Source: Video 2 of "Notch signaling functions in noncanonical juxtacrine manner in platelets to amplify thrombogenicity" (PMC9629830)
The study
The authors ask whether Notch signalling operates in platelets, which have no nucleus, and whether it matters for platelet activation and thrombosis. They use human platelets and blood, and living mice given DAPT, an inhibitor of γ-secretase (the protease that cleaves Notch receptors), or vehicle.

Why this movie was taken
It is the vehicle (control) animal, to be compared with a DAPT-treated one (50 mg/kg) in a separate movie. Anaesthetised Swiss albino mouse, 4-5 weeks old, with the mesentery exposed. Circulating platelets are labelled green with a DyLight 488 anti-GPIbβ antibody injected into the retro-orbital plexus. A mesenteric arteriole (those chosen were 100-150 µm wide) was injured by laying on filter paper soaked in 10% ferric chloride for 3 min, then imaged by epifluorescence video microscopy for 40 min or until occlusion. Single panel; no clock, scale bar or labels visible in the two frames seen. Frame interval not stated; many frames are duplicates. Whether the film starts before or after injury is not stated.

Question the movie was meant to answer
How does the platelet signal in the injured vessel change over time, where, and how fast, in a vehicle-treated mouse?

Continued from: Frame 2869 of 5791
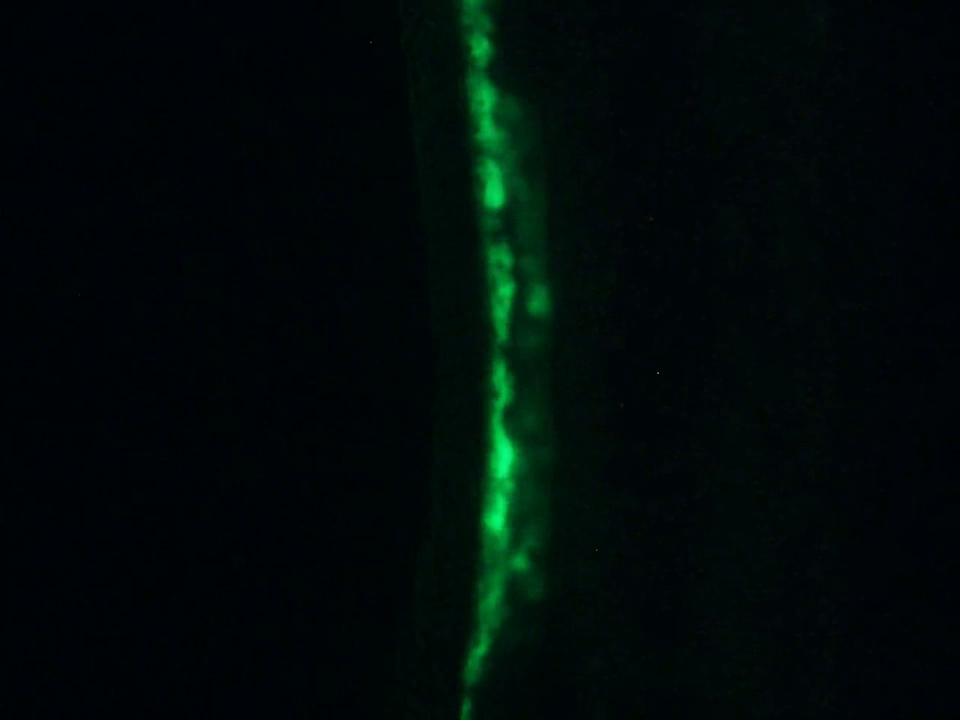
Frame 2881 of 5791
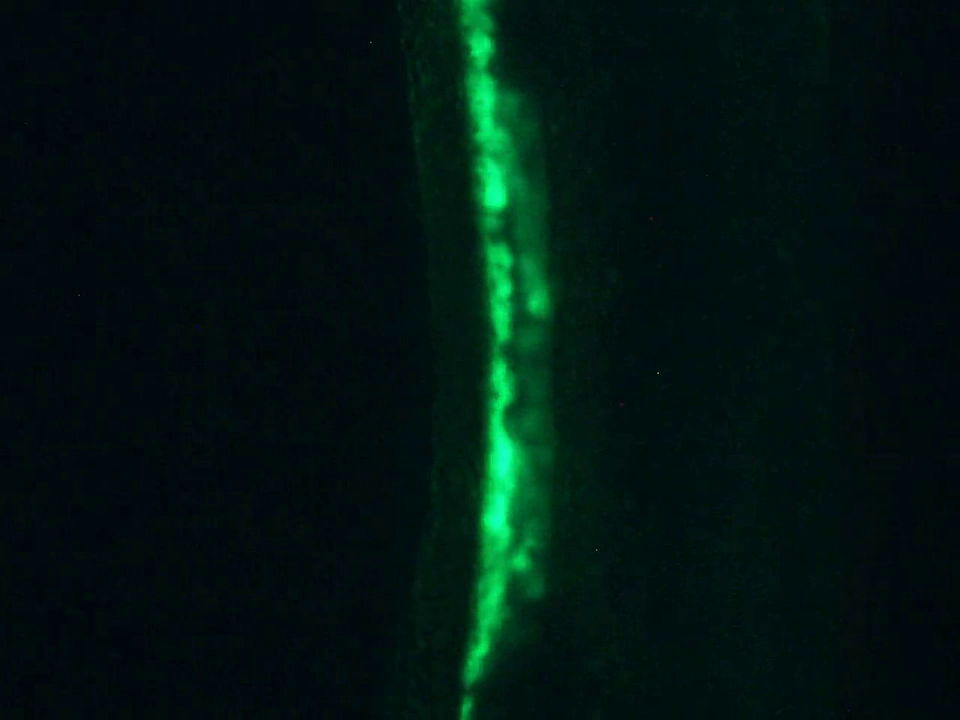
The mural thrombus keeps its architecture over this short interval, with little sign of net platelet gain or loss. Every lobe holds its site and outline, and the notches between the middle lobes persist, so the bonds at these bases resist the flow. The apparent brightening cannot be read as recruitment, because the dark tissue and the empty broad band brighten with it, as expected from a change in illumination or exposure. For the same reason, part of the dimming I described in the last note, especially in the lower taper, may not have been platelet loss.

The one probable local change is across the gap, where the long-lived focus now continues into a hazy streak along the inner line, while its compact end stays put. Platelets are probably collecting beside that anchored site again, though brighter light could also reveal faint ones already there. The small branched aggregate stays attached, and a dimmer channel still separates most of the two deposits, so occlusion is not evident.

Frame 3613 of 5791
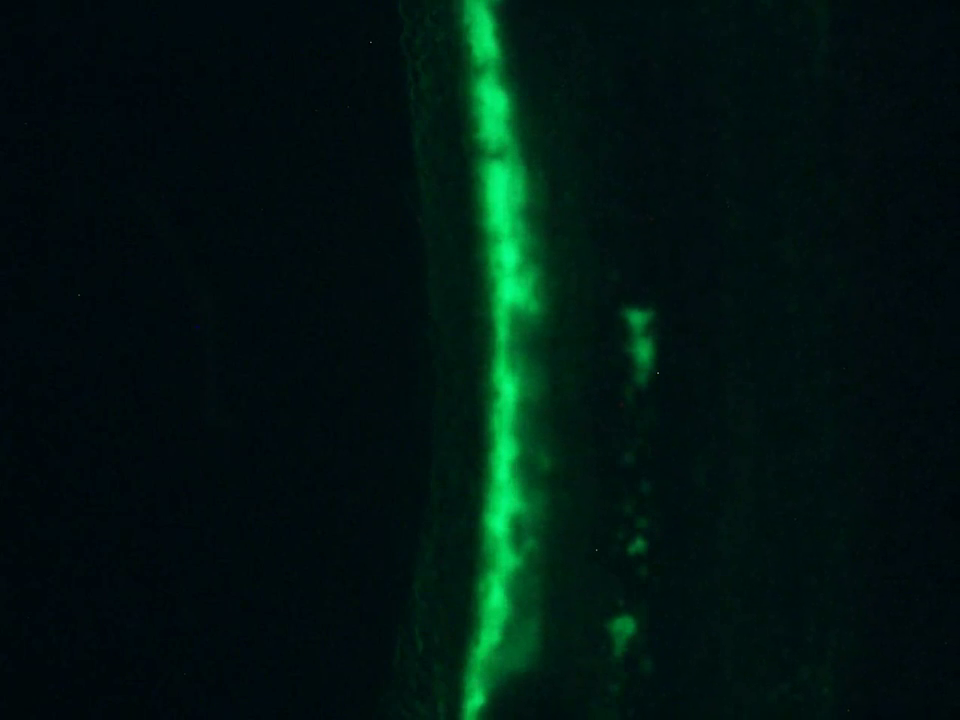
Platelet capture has opened a second front: a new row of adherent platelets is forming beyond the inner line, where the band had stayed clear of thrombus for a long time. One focus appears first and holds its site, small beads then string out along the vessel axis, fade and return, and late on two clumps enlarge. This repeats the early stage at the injured wall. The row lies at the edge of the dark channel beyond the band, where small foci stuck only briefly soon after injury. That suggests a companion venule, injured by the same ferric chloride paper and retaining platelets later than the arteriole, although the far side of one wide lumen is not excluded.

The original mural thrombus also gains platelets, but unevenly. Its upper lobes swell and slim about every 120 frames, and its middle lobes fuse and thicken, slim and notch again, then refill, so supply and shear loss are alternating. A mid-wall hazy aggregate comes and goes, probably embolised, and much of the haze along the inner line clears. The long-lived focus shrinks but keeps its place until the thrombus bulges into it. That is local contact in projection, not proof of occlusion.

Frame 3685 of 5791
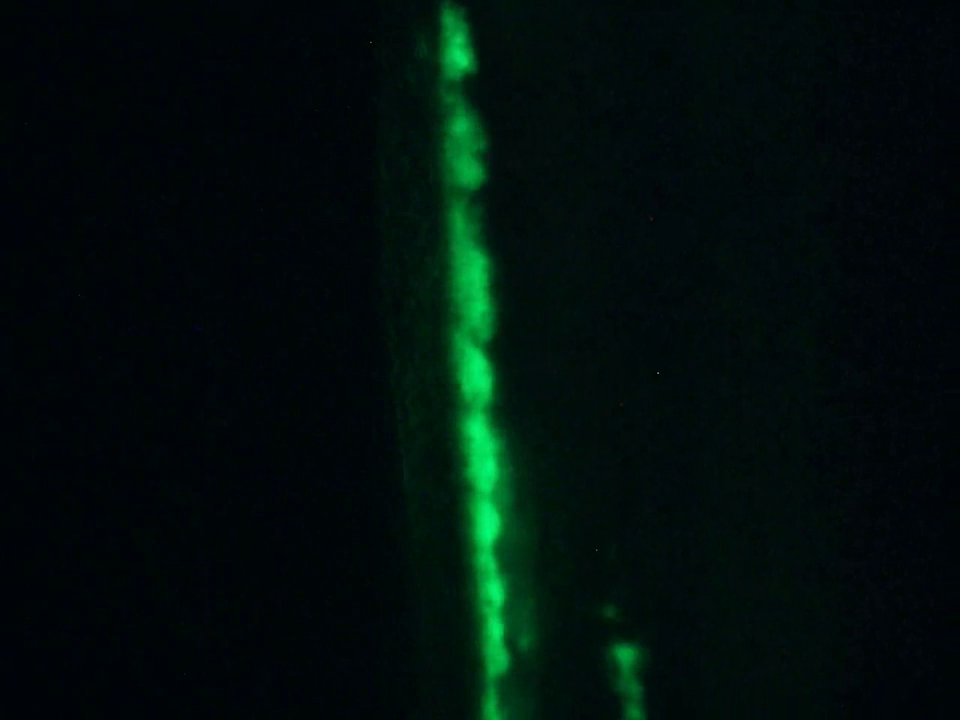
The injured wall has retained platelets well beyond the stretch followed so far. The view moves along the vessel, carrying the far-row clump with it, and brings in a neighbouring segment where the mural thrombus continues as thick lobes split by oblique clefts. These lobes were already there when they came into view, so they are not new recruitment. Their repeated lopsided shape probably reflects shear sculpting, although flow direction cannot be read here.

In the stretch seen before, the thrombus loses bulk on its lumen side. The bulge that reached the long-lived focus shrinks early to a small hook, then leaves a faint separate spot beside a slimmer ridge. The contact in the last note was therefore temporary, though dimmer light exaggerates the thinning.

The far-row clump keeps its notched form, so it is firmly attached, and a faint focus just above it becomes clearer. No deposit is visible beyond that in the new segment, so this second front is still local, and no occlusion is visible.

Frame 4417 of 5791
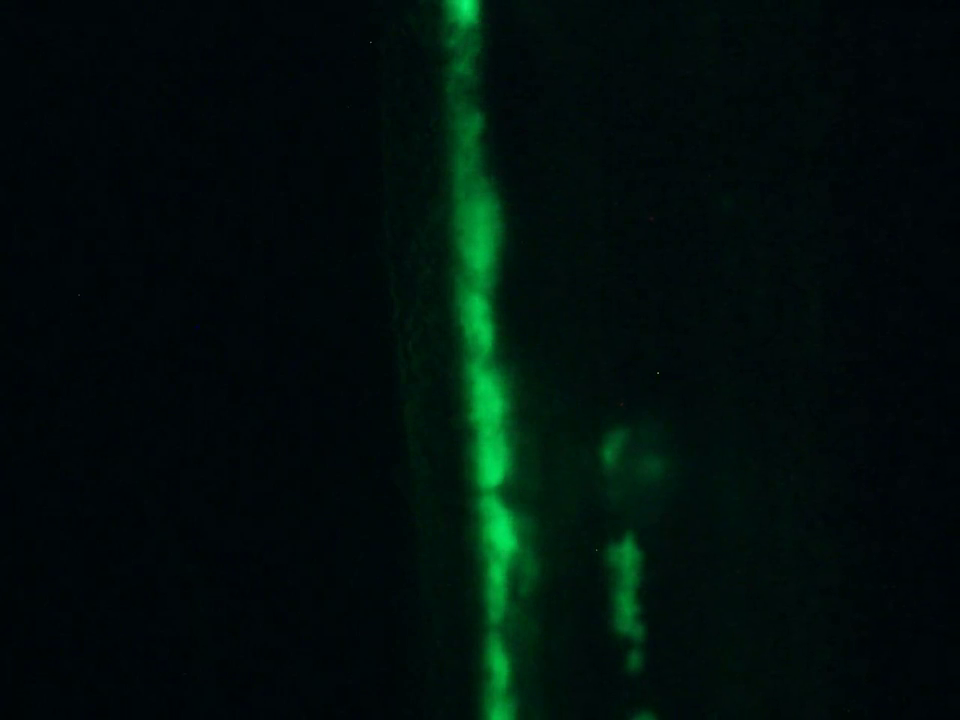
The second front of platelet capture is spreading along its vessel, into a stretch that had no deposit when it came into view. After a small shift of the tissue, which alone moves the far-row clump, beads collect at its tip, merge into a branched head and then slim into one column. A separate faint focus later appears farther along, enlarges at one site and gains a hazy neighbour on the side away from the original thrombus. Platelet clumps in this row creep back toward the stretch filmed first, whereas those on the original thrombus creep the other way. Clumps held loosely are probably dragged with the flow, so blood probably runs in opposite directions in two vessels, as in an arteriole and its companion venule. The row would then sit on the venule wall nearest the arteriole, with the haze in its lumen.

The original mural thrombus alternates between filling and sudden shedding. The clefts between its upper lobes fill, and then, near frames 4071-4101, the topmost stretch and the middle ridge each lose platelets within about ten frames, leaving a thinner, beaded strand that refills. The second front does not jump at the same moment, so this is probably embolisation rather than skipped time. A hook on the lumen side grows, shrinks and partly returns. A wide gap separates the deposits, with no occlusion visible here.

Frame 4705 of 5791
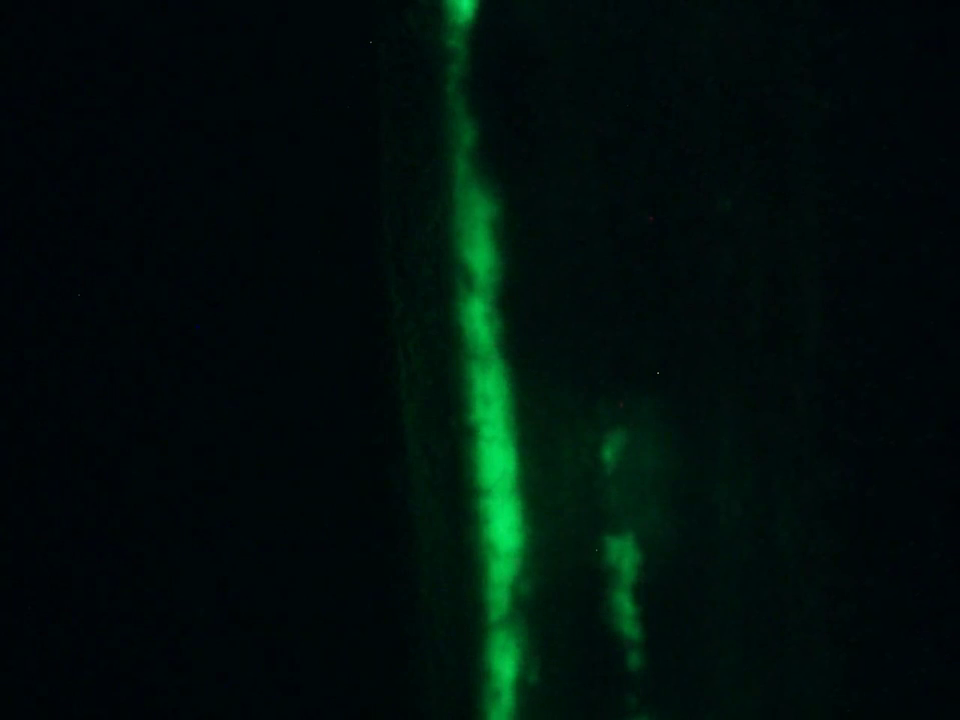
The mural thrombus abruptly loses platelets in one stretch while gaining them in the next, then rebuilds. Its middle lobes thicken and, near frame 4510, shed their lumen-side layer within about ten frames. Over the same frames a bulge appears on the upper stretch, which lies downstream if clumps creep with the flow, so part of the shed layer was probably recaptured there. That bulge shrinks to a small knob, and the wall above it ends as a thinner strand. The middle lobes meanwhile slim, split, then refill and fuse into a broad ridge that closes the deep notch and takes in most of the lumen-side hook. The surrounding tissue stays dark and the second front does not jump, so neither a light change nor skipped time explains these opposite changes.

The second front has stalled rather than kept spreading. The haze beside its separate focus becomes diffuse and then largely fades, so that recruitment was mostly transient. The focus and the column below nearly hold their shapes, suggesting tightly bound platelets with little new supply. The gap between the deposits stays open, with no occlusion visible.

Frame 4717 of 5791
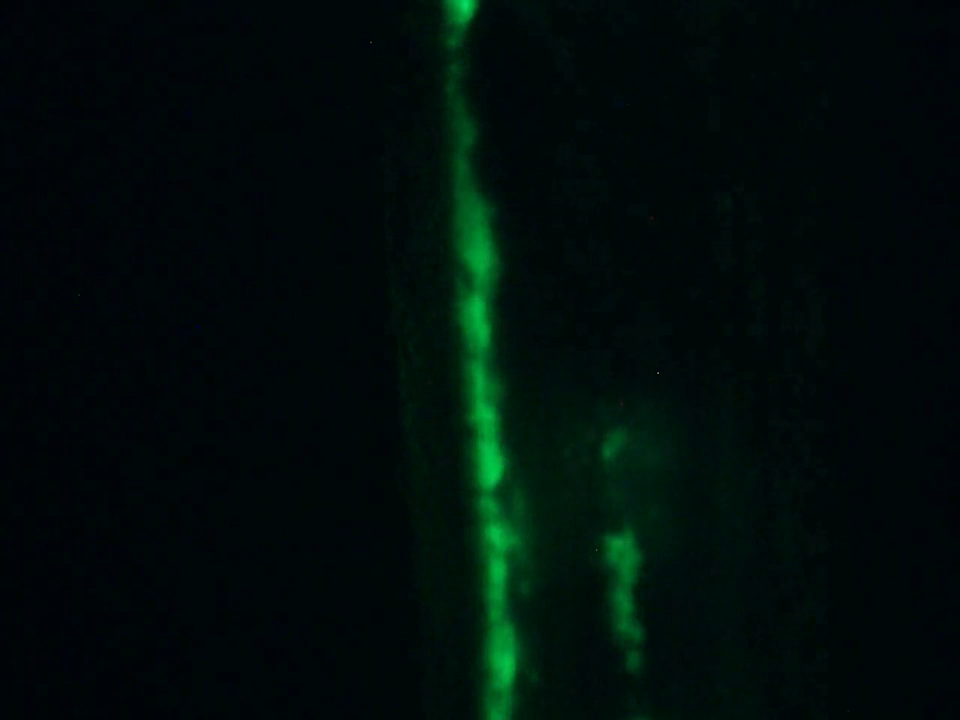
The mural thrombus again sheds the lumen-side layer that had just filled its middle stretch, most likely as an embolus, although no detached piece is seen leaving. This is about 200 frames after the last such loss, at the same site, and larger: the signal at its lumen edge falls by over two-fifths. The loss is complete within two frames and nothing refills it afterwards. Such sudden loss suits a loosely bonded cap torn off by shear better than gradual stripping of single platelets. The upper lobe loses a little, while the lower mass and the second-front column hardly change, so dimming, refocusing or a skip in the recording is a poor explanation.

What remains is a narrow, beaded strand along the wall, with the deep notch reopened at its old site and a spur and faint filament on its lumen side. The fusion in my last note was therefore superficial: new platelets had covered the notch and hook without binding them firmly together. The surviving strand is probably the better-anchored base, perhaps fibrin-reinforced, though neither fibrin nor activation is labelled. The gap to the second front widens, so occlusion is no closer.

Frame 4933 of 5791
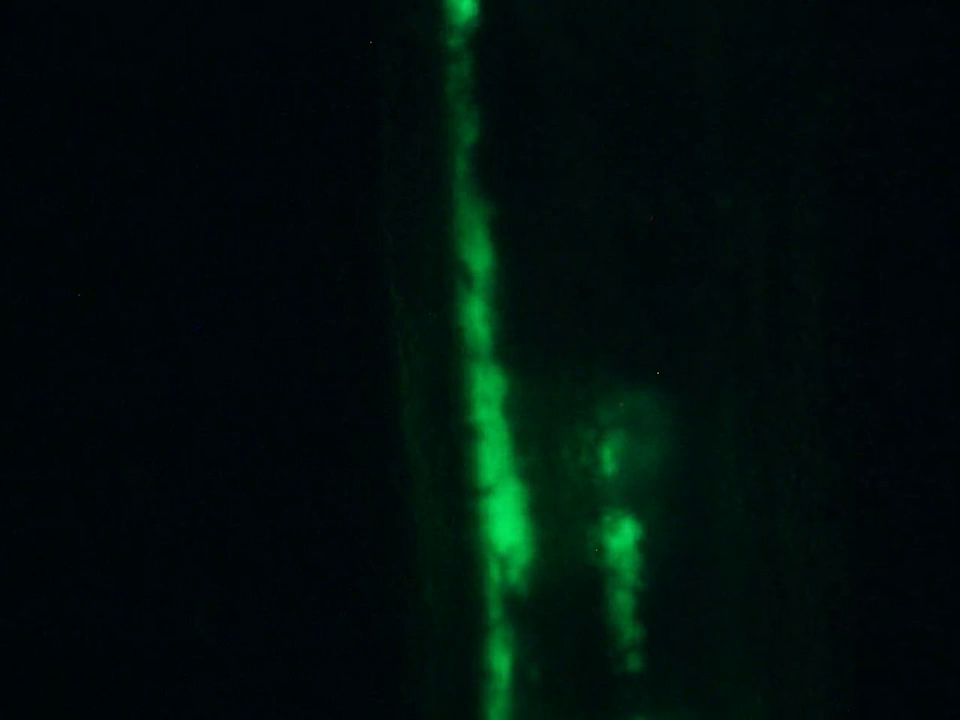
The mural thrombus rebuilds at the site that had just shed its cap, so the surviving strand was still able to capture platelets. The spur and faint filament on its lumen side thicken first, then the lobes above swell. The deep notch fills last, leaving a broad, fused ridge with a ragged lower end. This growth is gradual, unlike the sudden loss before it, which suits platelets joining singly or in small groups. The base probably still presents adhesive proteins and local ADP or thromboxane, though the label cannot show them. Below the ridge, the lower mass thickens, then abruptly slims to a strand, probably by embolisation.

The second front is not fully stalled, as I suggested earlier: its column gains brightness and bulk at its upper end, and haze gathers again around the separate focus, which keeps its site. The ridge narrows the gap between deposits, but a dark channel remains, so capture and shedding are still cycling without visible occlusion.

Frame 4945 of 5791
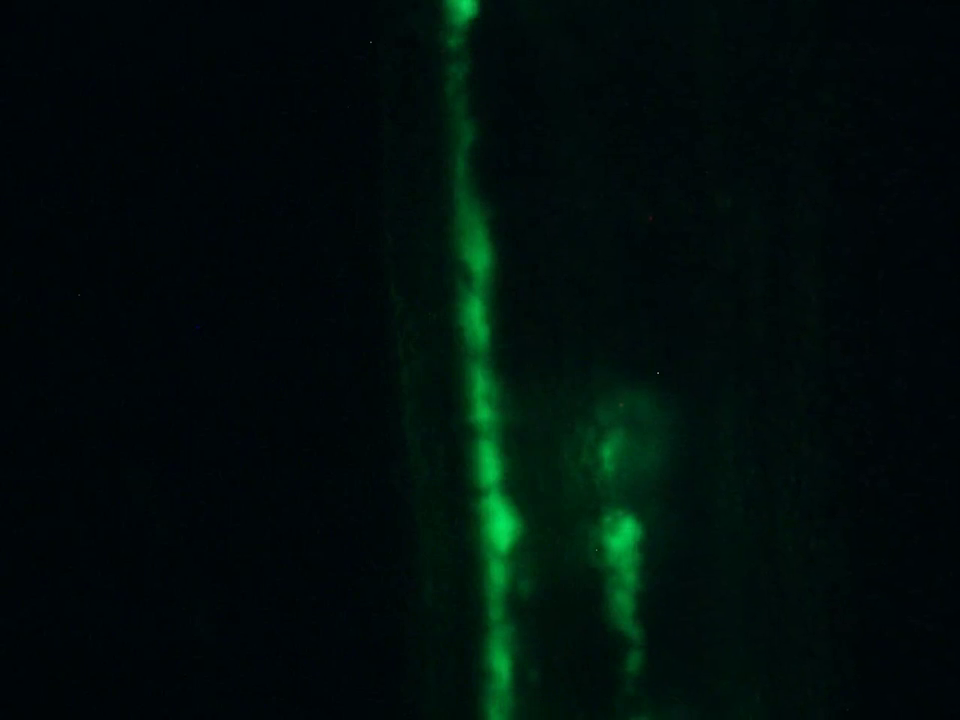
The mural thrombus sheds its rebuilt middle ridge almost as abruptly as it lost the earlier caps, most likely as another embolus, although no detached piece is seen leaving. Most of the loss is over within four frames, whereas the rebuilding took over 200. The second-front column and its separate focus stay nearly as bright and do not jump, so neither dimming nor skipped time explains it.

The ridge parts again near its old notch and returns to a narrow, beaded strand along the wall. Losses at this site now recur roughly every 200 frames. That suggests a steady supply rebuilds the lumen-side layer until it protrudes far enough for shear to break it, probably because its αIIbβ3–fibrinogen bonds have had little time to stabilise, while the wall-side platelets are firmly anchored. The exception is a compact knob just below the notch, which survives and may be better bound, while a faint spot remains where the ragged lower end was.

The second-front column slims slightly to a thin tail, and haze persists around its separate focus. The gap between deposits widens again, with no occlusion visible.

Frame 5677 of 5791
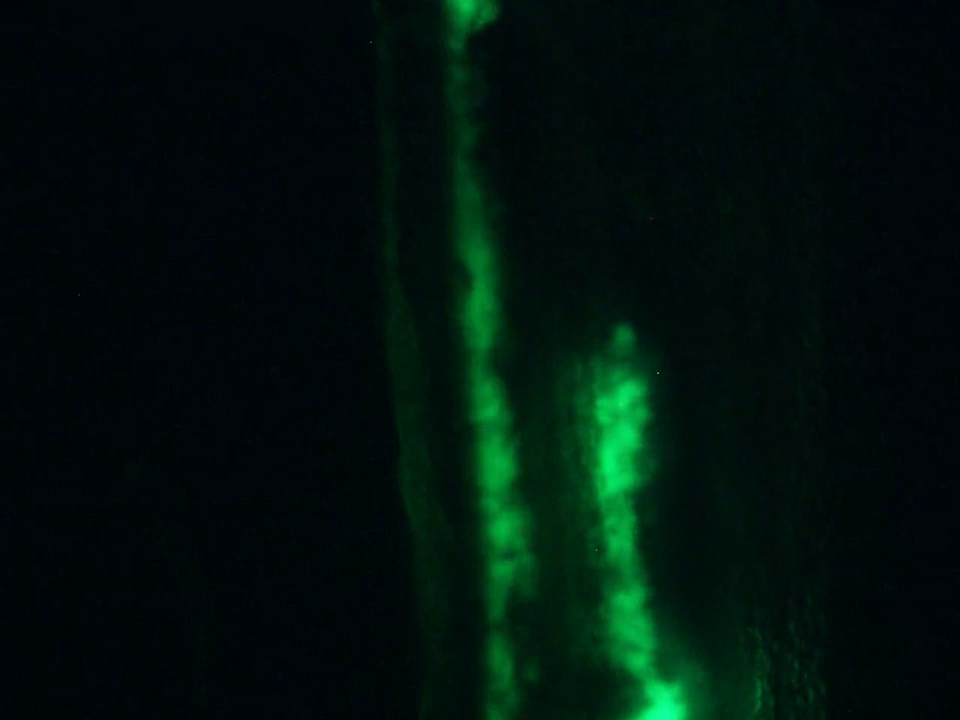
The second front has become the main site of net platelet gain, its labelled area growing more than fourfold, while the original mural thrombus still cycles. Its separate focus gains lobes, loses and reshapes some of them, then thickens steadily, creeps toward the column below and fuses with it. The column broadens toward a bright mass at the edge of view, and a small knob appears late at its upper tip. The original thrombus does not brighten in parallel, so illumination cannot explain this gain. The focus was therefore a durable capture site. Probably its αIIbβ3–fibrinogen bonds, perhaps with fibrin, now hold new platelets long enough for others to join, helped by lower shear if this is the venule.

Along the original wall, the middle ridge fills and abruptly sheds three times, again about every 200 frames, then partly regrows with a ragged lumen-side edge. Each refill is no larger than the one before, so supply or adhesion there may be waning. A faint glow also builds in the layer outside this wall, perhaps label leaking through injured endothelium, or scattered light. Grainy signal near the bright mass, farther across the band, could be new adhesion or wall texture lit by scattered light. The two deposits remain separated, with no occlusion visible this late in the recording.

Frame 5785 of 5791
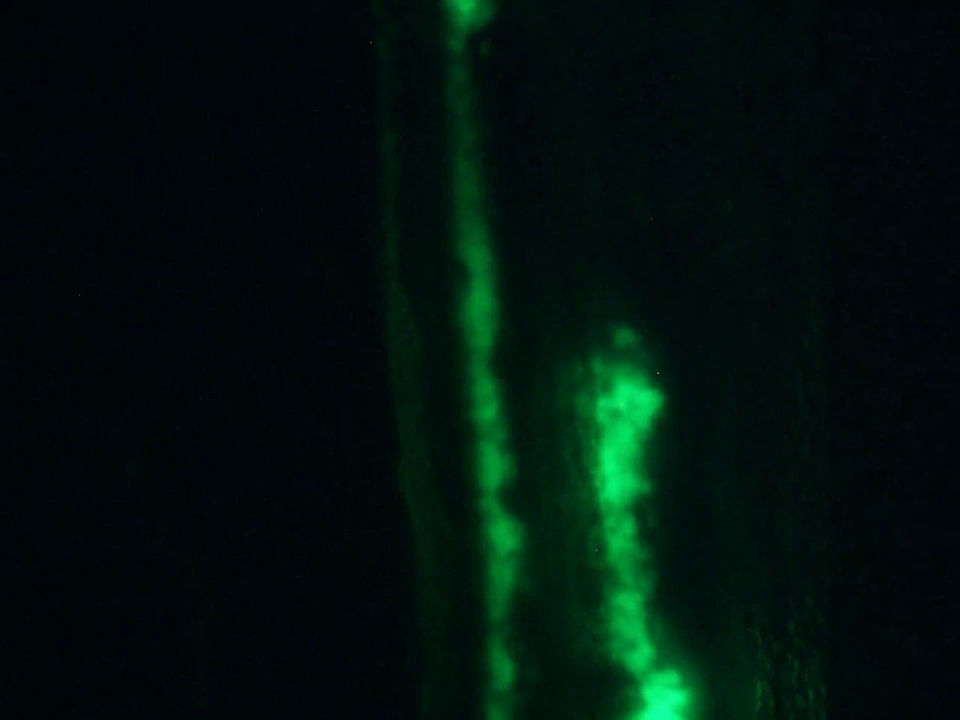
The second front keeps its platelets and grows modestly, while the original mural thrombus goes through one more cycle of filling and shedding. On the original wall, the ragged lumen-side edge first fills into a smooth, swollen ridge. That ridge then slims abruptly and its notch reopens, most likely by embolisation. A knob below the notch stays attached and regains a little bulk, again suggesting a firm base under a weakly bonded outer layer.

The head of the second front instead builds a shoulder on its far side that persists, so platelets captured there resist shear better, although its small tip knob shrinks. The grainy signal farther across the band keeps its pattern without growing, so wall texture is now likelier than new adhesion.

As the recording ends, this vehicle-treated vessel holds two sizeable, separate deposits with no visible occlusion in this segment. Flow was not measured, and occlusion outside the view cannot be excluded.

